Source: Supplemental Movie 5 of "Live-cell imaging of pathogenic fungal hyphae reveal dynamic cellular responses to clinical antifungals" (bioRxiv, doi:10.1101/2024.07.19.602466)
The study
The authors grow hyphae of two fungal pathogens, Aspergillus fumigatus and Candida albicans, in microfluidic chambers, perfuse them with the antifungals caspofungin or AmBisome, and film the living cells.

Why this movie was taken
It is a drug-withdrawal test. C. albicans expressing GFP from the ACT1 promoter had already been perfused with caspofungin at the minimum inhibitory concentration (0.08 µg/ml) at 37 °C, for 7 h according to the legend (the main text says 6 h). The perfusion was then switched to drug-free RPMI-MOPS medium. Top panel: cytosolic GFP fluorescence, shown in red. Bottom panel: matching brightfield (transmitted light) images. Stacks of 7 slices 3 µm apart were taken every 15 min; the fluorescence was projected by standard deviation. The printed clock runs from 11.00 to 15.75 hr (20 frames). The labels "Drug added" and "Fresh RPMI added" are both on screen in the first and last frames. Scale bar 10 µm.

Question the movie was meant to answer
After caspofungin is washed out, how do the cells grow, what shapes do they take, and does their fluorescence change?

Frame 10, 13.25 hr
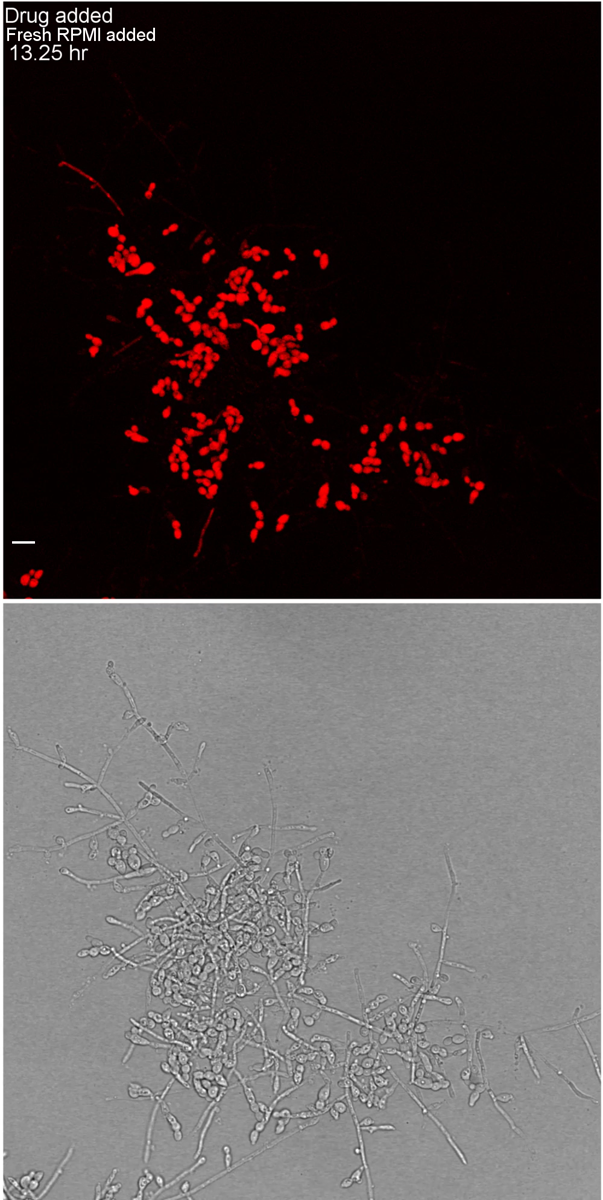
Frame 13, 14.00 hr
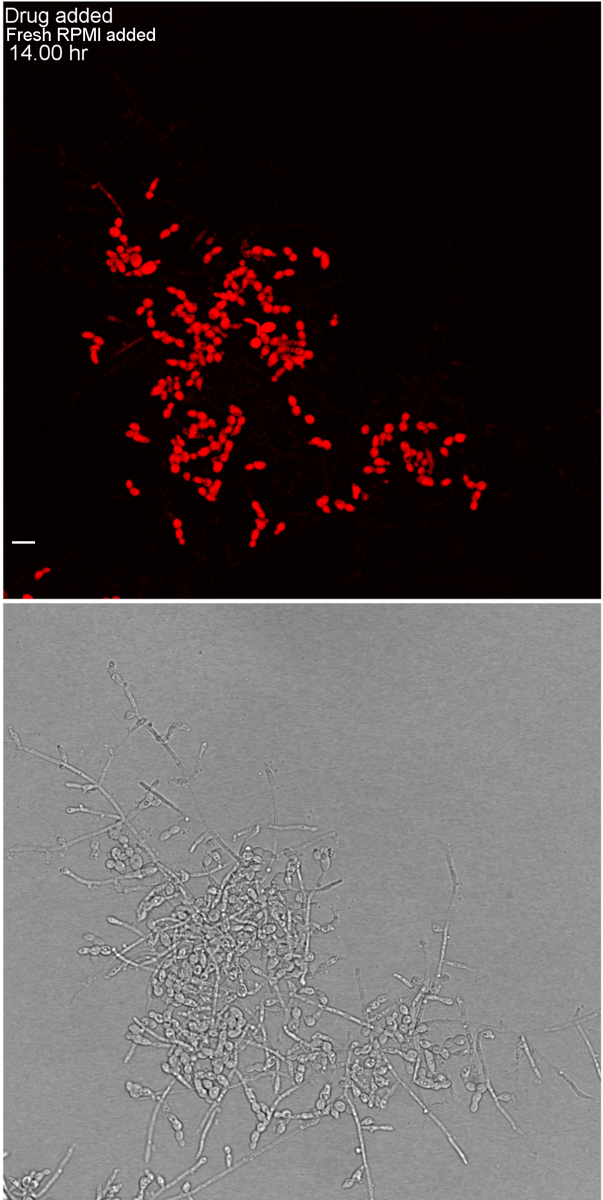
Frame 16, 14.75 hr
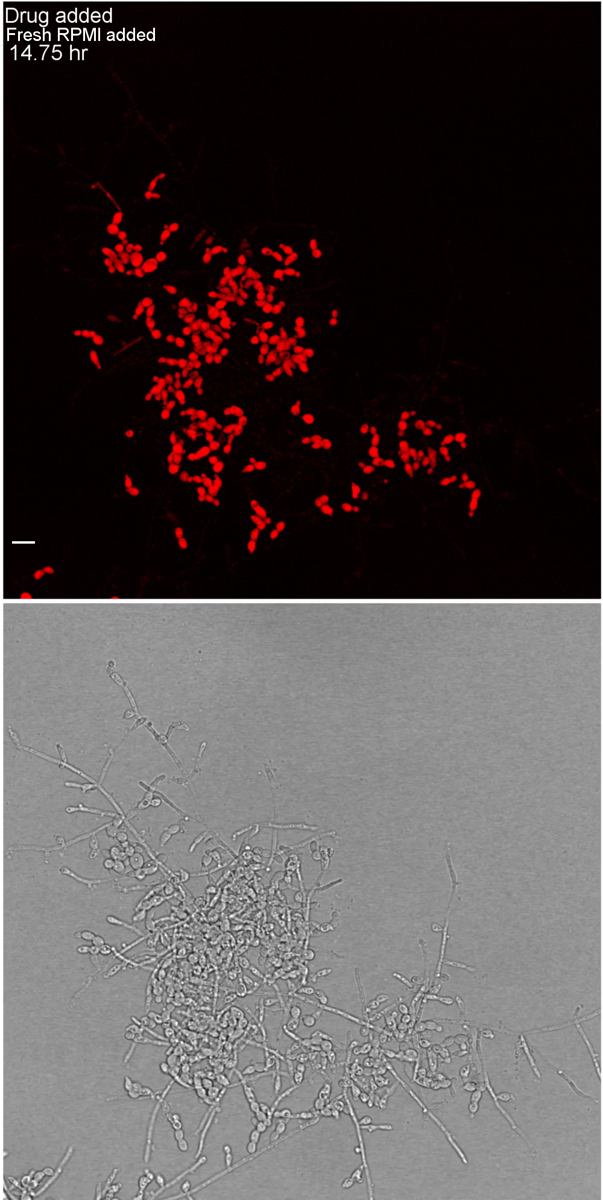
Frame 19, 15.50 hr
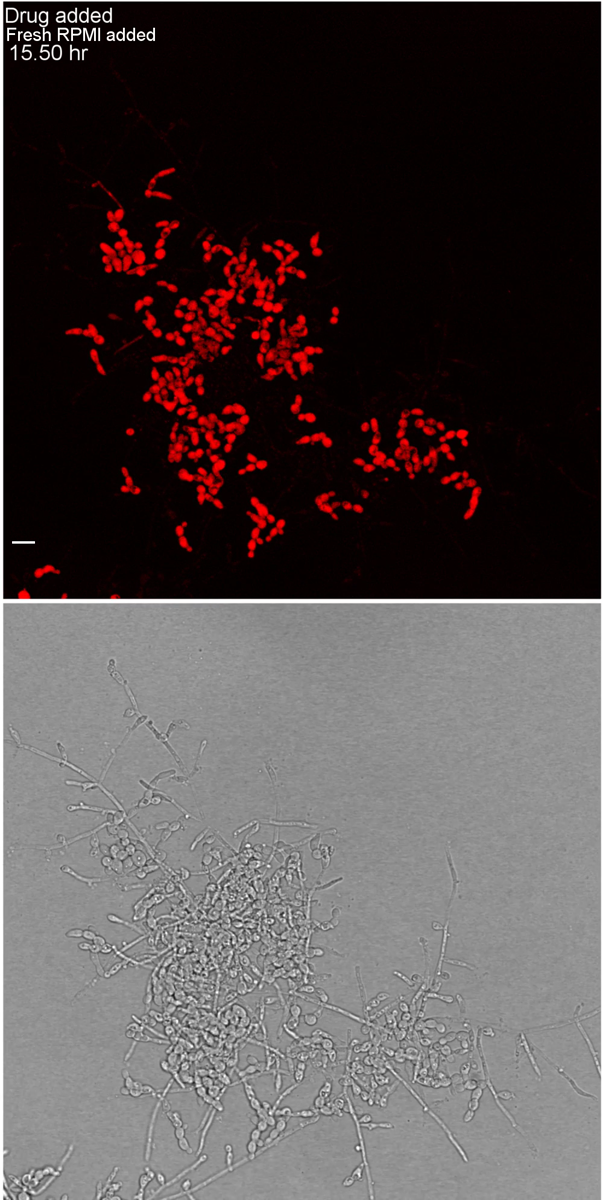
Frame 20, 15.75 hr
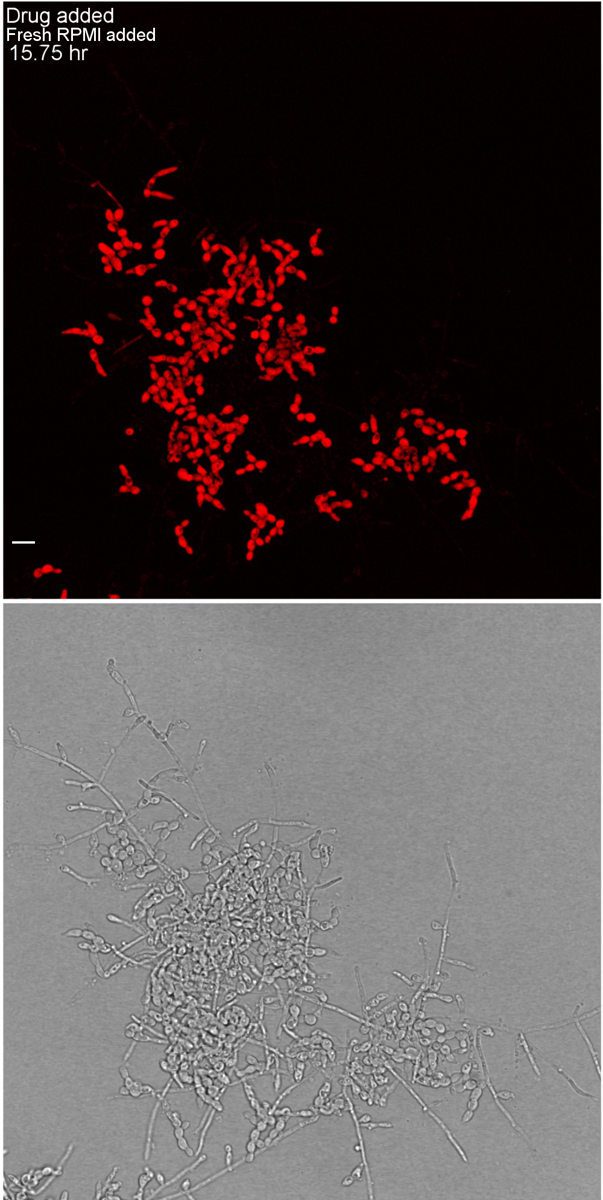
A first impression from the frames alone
The most swollen cells fail within about 1.5 h of each other, hours after washout. Seen: the two large centre-right cells collapse by 14.50 hr. One large upper-left cell looks hollow at 15.00 hr and has lost its outline by 15.25 hr, and its large neighbour is dark by 15.75 hr. Smaller cells beside them stay bright. Established: at equal turgor and wall thickness, wall tension rises with radius. Inference: survivors may split into those that confine expansion by making buds and those that keep swelling isotropically until the wall yields, giving a size limit on survival. Only four cells were followed this way, and they were noticed partly because they failed.

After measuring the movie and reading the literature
Big yeast cells burst late; size limit unproven
Four large Candida cells do fail late in a film labelled as drug washout, but two empty out and two only shrink while staying bright, and the two that emptied had both made buds, so protection by budding is contradicted in those two cells and a size limit on survival is neither shown nor excluded.

First, what went against me. In the late window, wider cells were lost more often: 22 losses in 636 cell-frames, odds ratio 1.45 per px of width (1.09-1.84), and 1.41 (1.06-1.94) without the two nominated cells that emptied. An effect of size is therefore not excluded. A limit on size is not shown either.

Caspofungin weakens the fungal wall, and the authors already report that Candida albicans goes on budding and bursting for hours after drug-free medium returns. The first reader proposed more: that the most swollen cells fail at a size limit, and that cells which bud are spared.

All four named cells change abruptly, but not alike. Two of four, in the upper left, lose their cytosol: the spindle cell between 15.00 and 15.25 hr, the ovoid between 15.50 and 15.75 hr. Two of four, in the centre right, shrink between 14.25 and 14.75 hr (96 to 57 px; bright area 119 to 48 px) while an attached hyphal stub dims, and both stay bright afterwards. They may be one connected remnant, so counting two independent deaths is unsafe; the connection is inference. The round one had not been swelling.

On size, the evidence is mixed. Before 13.75 hr width had no effect (40 losses in 884; odds ratio 0.89, 0.67-1.18), nor over the whole film (62 in 1,520; 1.16, 0.88-1.40). The late trend weakens to 1.27 (0.91-1.80) without small buds and the nominated cells, and the widest class then lost only 1 of 21 cell-frames. Young buds being rarely lost could explain much of it. My earlier uncleaned analysis showed no rise, but merged clumps make it unreliable.

On budding, the reader's own examples disagree: 2 of 2 cells that emptied had buds. The ovoid carried one from the first frame; the spindle cell was lost while its full-sized bud stayed bright. Hazard by budding state, age and 3D volume could not be measured here, and wall tension is untested.

There is no independent repeat. Movie 2's caspofungin panel is the same footage, without the washout label in the late frames viewed. Movie S4's cells are too small to measure.

The nearest paper is the source's journal version, PMC12884456, which reports the post-washout lysis; the mechanical idea is established for bacterial bulges in PMC8372035. What is left is one pair of cells that shrank yet kept GFP, and a weak late width trend worth testing with lineage tracking and a membrane-integrity dye.

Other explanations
1. Size-dependent lysis late after washout (about 30%). For: late odds ratios above. Corrected for detection, late hazard per 15 min in clean segments is 1.2%, 3.0%, 7.5%, 9.4% from narrowest to widest (1/135, 7/291, 11/178, 3/32). In the f14 wide cohort 3 of 6 were lost (2 of them nominated), 1 of 6 shrank (nominated), and at least 1 of 6 stayed bright to f20. Against: no early effect; widest class rests on the nominated cells; the late window was chosen because of the finding; the nominated-out rank test restricted to width >=7 px gives p=0.09; repeated frames of one cell.
2. Age, or amount of drug-era wall, rather than size: compatible with everything seen, untested; wider cells are likely older and small buds are young. It would also produce the late trend.
3. Centre-right pair lysed and smaller neighbours became visible (about 35% for that pair). For: projection, crowded site. Against: remnants at the original positions, and the round cell's brightfield outline shrinks too.
4. Drift, focus or display artefact (<5%): neighbours unchanged in the same frames.
5. Budding protects mothers (about 5%): contradicted by 2 of 2 upper-left mothers. By eye about half of the 22 late losses touched another cell that stayed bright.

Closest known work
Nearest opened: PMC12884456 (passages), journal version of the source. Same: budding and lysis continue after washout (Movie S5). Differs: no size analysis of lysis in the passages read; post-lytic resuscitation is reported for A. fumigatus, and C. albicans hyphae are said to lack apical filamentous salvage growth. Left as new: the shrink-but-stay-bright pair (one site) and a weak late width trend.
PMC8372035 (opened, passages): E. coli under beta-lactam; bulge stress pR/2 and lysis at a yield stress. Same mechanical idea; differs in organism, membrane bulge without wall, and time scale.
Abstract only, not opened: PMC6763471 (S. cerevisiae turgor and maximum size model, no drug), PMC2271054 (chitin rescues C. albicans from echinocandins), PMC8729787 (chitin falls after echinocandin removal, high-chitin subpopulation).

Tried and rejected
My first analysis used all segments and gave hazard flat or falling with width; merged clumps fill its wide classes, so I no longer rely on it. Clean segments (solidity >0.93, aspect <1.9) rise with width late. Full list of clean size tests: all p=0.12; isolated p=0.69 (32 events; median width 7.72 lost vs 7.86 kept); wide vs rest all 4/63 vs 58/1,457 p=0.32; late 3/32 vs 19/604 p=0.09; f17-19 p=0.009 (0.04 without buds), late without buds p=0.03. Adding the centre-right pair gives p=0.005-0.045, rejected as circular. A gallery of all 22 late events shows mostly true losses; a few in clumps could be movement. A scan for other shrink-but-bright cells gave 57 hits, mostly indistinguishable from watershed splitting. Random medium cohort at f14: at least 2 of 12 entries lost, but two entries are the same pair of cells. Global matching to Movie 2 was poor; local matching settled it.

